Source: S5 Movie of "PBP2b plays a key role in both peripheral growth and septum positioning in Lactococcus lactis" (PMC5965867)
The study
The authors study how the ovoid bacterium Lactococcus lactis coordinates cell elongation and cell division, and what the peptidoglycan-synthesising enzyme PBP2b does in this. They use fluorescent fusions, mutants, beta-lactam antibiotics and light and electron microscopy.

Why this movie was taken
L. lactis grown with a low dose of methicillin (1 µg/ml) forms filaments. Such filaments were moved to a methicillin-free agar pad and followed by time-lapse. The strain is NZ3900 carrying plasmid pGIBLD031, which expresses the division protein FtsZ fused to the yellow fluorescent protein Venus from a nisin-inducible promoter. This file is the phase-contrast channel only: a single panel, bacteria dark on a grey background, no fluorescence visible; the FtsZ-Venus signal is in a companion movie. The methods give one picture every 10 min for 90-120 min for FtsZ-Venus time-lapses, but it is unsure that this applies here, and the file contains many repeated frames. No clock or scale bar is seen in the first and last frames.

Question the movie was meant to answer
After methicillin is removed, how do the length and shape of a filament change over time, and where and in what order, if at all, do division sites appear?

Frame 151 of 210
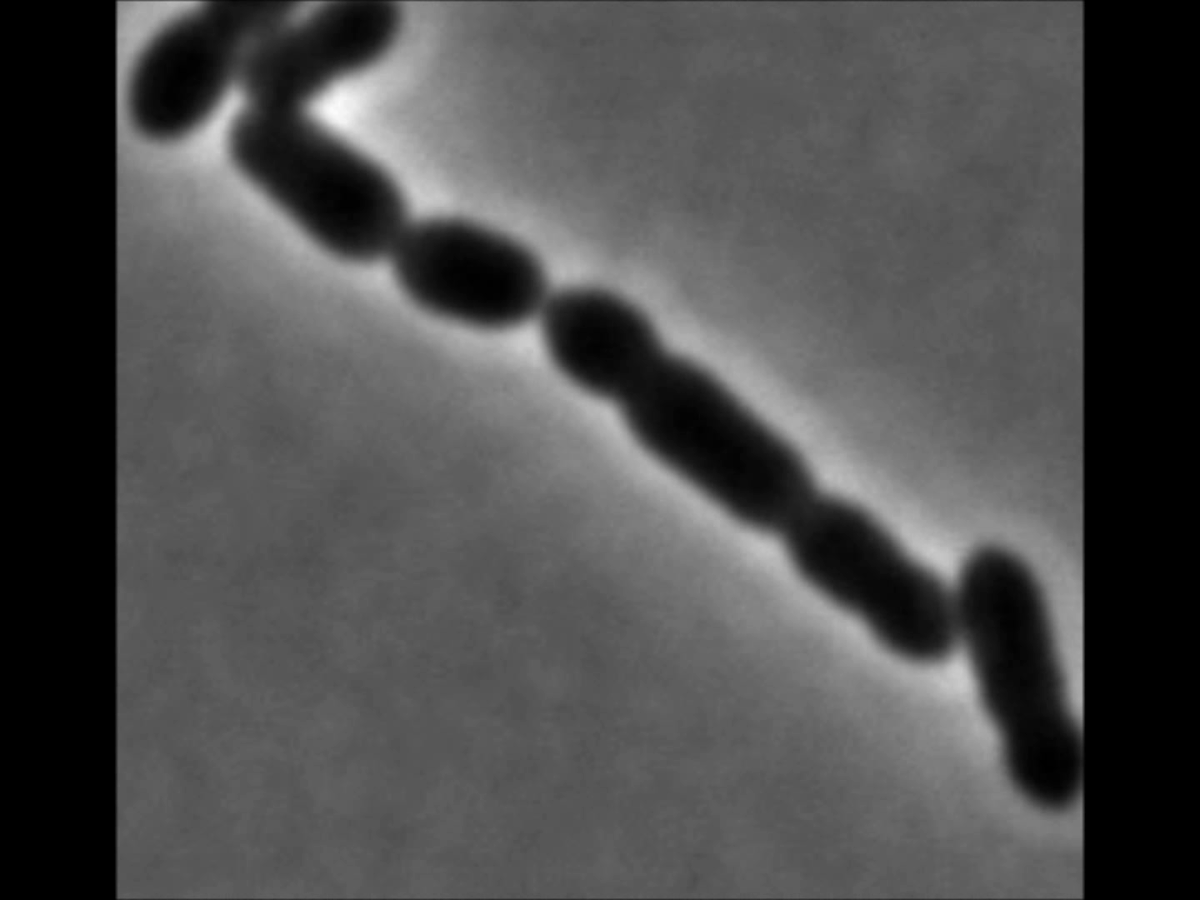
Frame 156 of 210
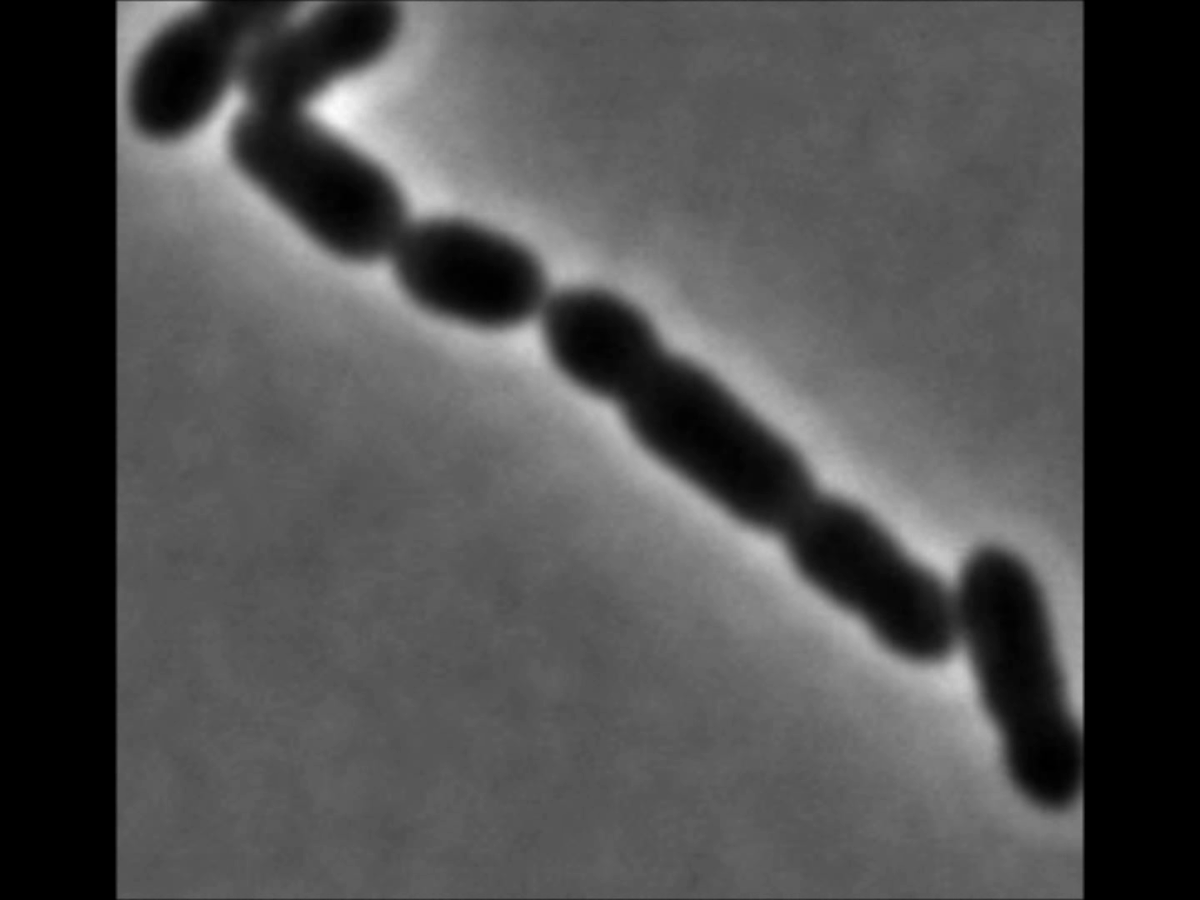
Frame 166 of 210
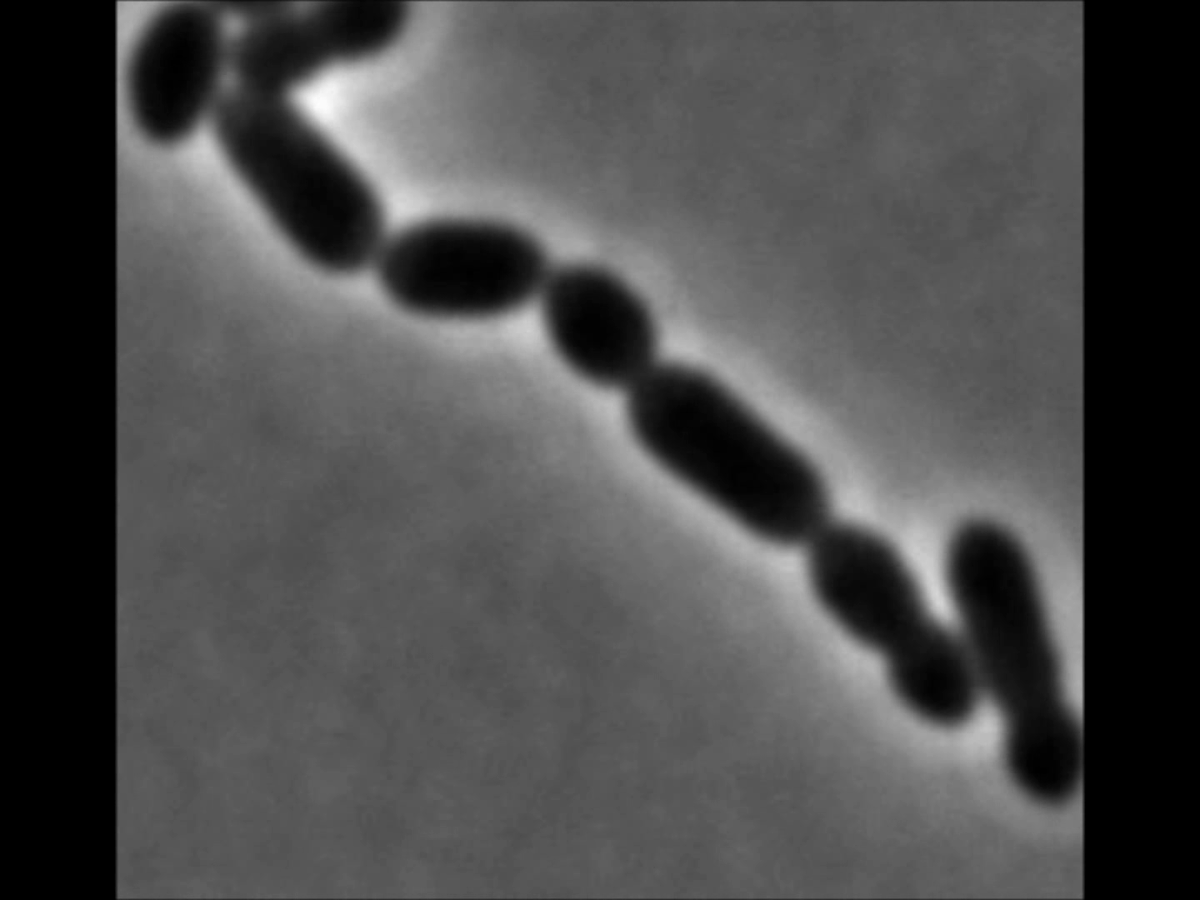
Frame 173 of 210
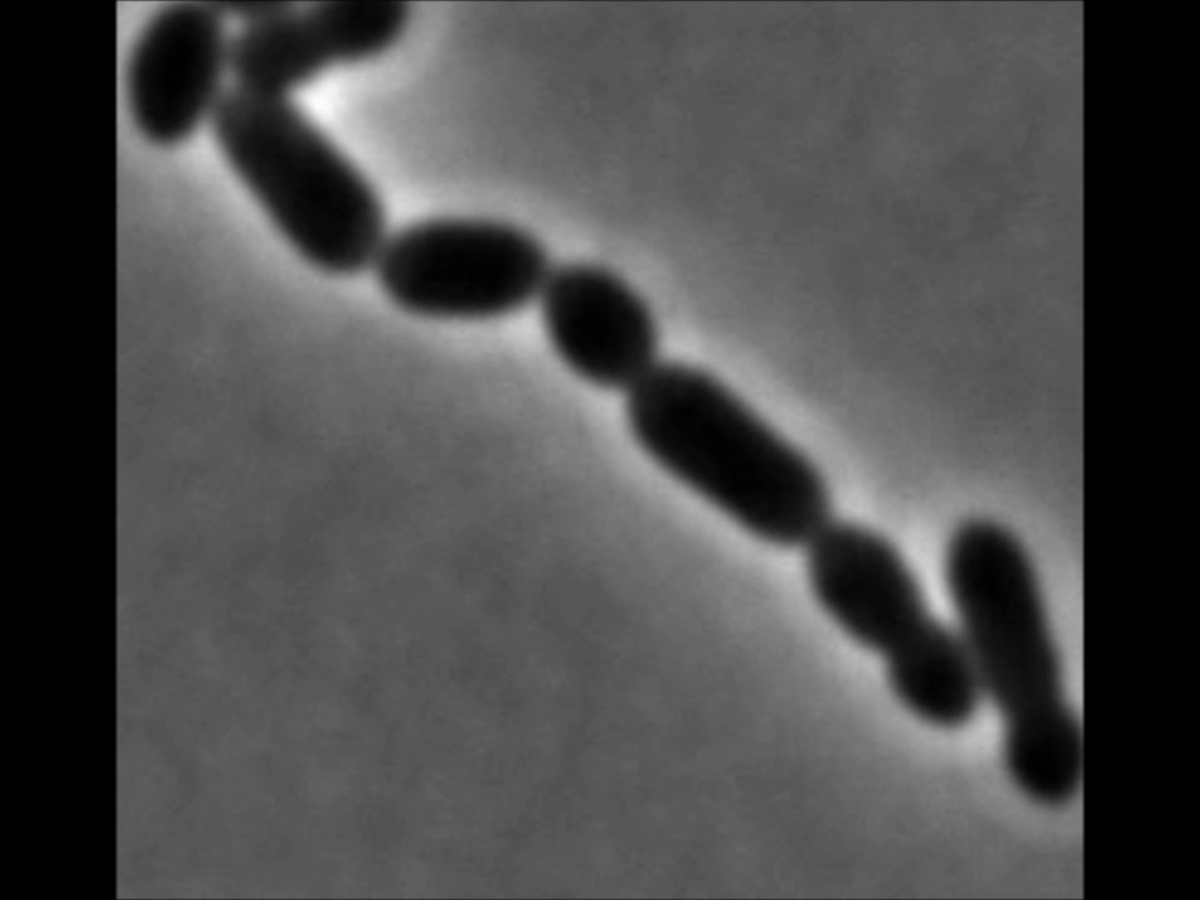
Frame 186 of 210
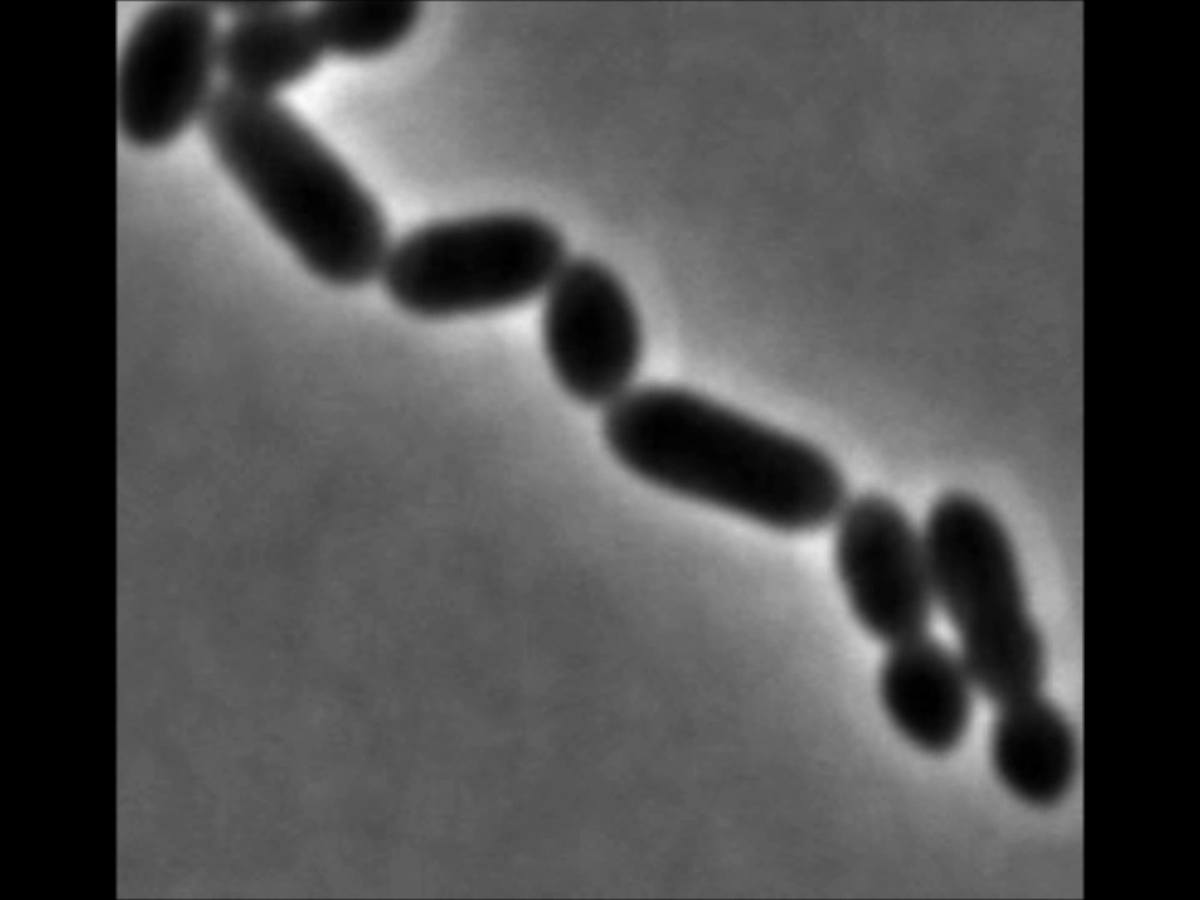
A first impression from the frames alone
A segment with no visible interior division site keeps elongating. Frames: this segment stays smooth-sided while lengthening from about two and a half to three widths. Its gain per step is roughly similar to that of its constricting neighbours. According to the notes, the companion movie shows no interior FtsZ-Venus band there until about frame 186, and then only two weak ones. Established: ovococci are thought to add peripheral wall mainly at FtsZ-organised internal zones, leaving old poles inert. Inference: either this segment grows from the two necks at its ends, or filaments make peripheral wall in a dispersed way that needs no bright FtsZ ring, or a weak ring is missed. The notes use this segment to discuss the trigger for division, not where its growth comes from.

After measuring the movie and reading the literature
Smooth segment grows, with FtsZ bands inside it
In one bacterial filament recovering from an antibiotic, a smooth middle piece does lengthen without pinching, but division-protein rings sit at its two ends and are then followed by two bands inside it, so no new way of growing is needed, although where the new wall enters was not measured.

What could not be tested comes first. No label shows where wall enters, the width-landmark test had no power, the PBP2b recovery movies were not opened, and the last still has no FtsZ image. The account below is of one segment in one filament, with one segment of a second filament for comparison.

After methicillin is removed, the Lactococcus filament cuts itself into pieces, and one inner piece stays smooth while its neighbours pinch. Its lengthening is real. The stated window holds four stills, 10 min apart. The piece goes from 224 to 257 px at near-constant width and its area rises 15%; four neighbours gain about 10 to 26%. Neck rounding is not the whole cause, as half-width length still rises from 198 to 221 px once the necks are nearly closed. No interior constriction is found in any of six stills.

The puzzle weakens in the companion FtsZ movie. After correcting a fixed offset, both future necks carry FtsZ peaks in three of three stills at steps 9-11, so the piece is bounded by rings while it gains 13% in length. Separate interior peaks are absent there, as the reader said. In the next still, frames 166-180, two bands stand inside at about 0.21 and 0.76 of its length, and at 0.23 and 0.74 in the last fluorescence still, 6-9 background SD high. The reader's notes placed them about one still late.

Some measurements do not favour this reading. Area is flat between the two stills that show interior bands (15099 to 15006), so bands and growth are not matched still by still. Band spacing does not widen over that step (128 to 116 px). In the second filament, the compared piece lengthens from 141 to 175 px with an interior band at 0.66-0.68 in four of four stills and then splits near 0.63, but no interior peak was found one still earlier.

The source paper states the mechanism: lateral rings constrict, each yields secondary FtsZ rings on both sides, and growth is local to these zones. Fig 9 draws such inner cells, while Fig 5 and S8 Fig stop before these frames. Outward-moving nascent FtsZ rings with midcell growth are also known in pneumococcus.

I judge this an ordinary case of the paper's own model, about 80% likely. FtsZ at the ends and then inside is seen; that wall enters there is inferred. A dispersed contribution is not excluded, but nothing requires it.

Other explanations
1. Dispersed side-wall growth without FtsZ: for, no interior peak at steps 9-11 while the segment gained 13% in axis, flat area when bands are present; against, rings at both ends in those same 3 stills, and the paper places PBPs with FtsZ rings in filaments. Not excluded by the landmark test. About 8%. 
2. Growth only from the two necks: for, rings at the necks to step 11 and a stall at step 12 to 13 as necks close; against, +7% area after closure. Probably part of the answer at steps 9-12; as the whole answer about 9%. 
3. Neck rounding, focus or segmentation: for, 233 to 234 px at step 12 to 13; against, axis, area and half-width length all end higher. About 3% as the whole explanation.

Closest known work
PMC5965867 (source, opened): same filament, same mechanism stated; left over is only the length series and FtsZ positions of one segment at 80-130 min, no new biology. PMC6386697 (opened at passages), the nearest other paper: in Streptococcus pneumoniae nascent FtsZ rings move out from the mature septum to daughter equators while peripheral synthesis emanates from midcell; other species, no antibiotic filament. PMC11481917 (not opened; abstract): pneumococcal lateral wall arises from the mid-cell zone. The authors' earlier filament model (reference 9) was seen only as cited; a search did not return it.

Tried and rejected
Interior width-profile matching: no power, stretches of about 0.8-1.4 often fit equally; steps 13 to 14 and 12 to 14 gave 0.8-0.96, at the edge of the search and against uniform stretch, but not trusted. First S7 run used a wrong window and found nothing; corrected in a check. Neck-to-neck lengths at steps 13-14 depend on hand-set path ends (234, 228, 248 px for steps 12-14) and were replaced by axis, area and half-width length. Band spacing as an old-wall ruler: only two stills have both bands.

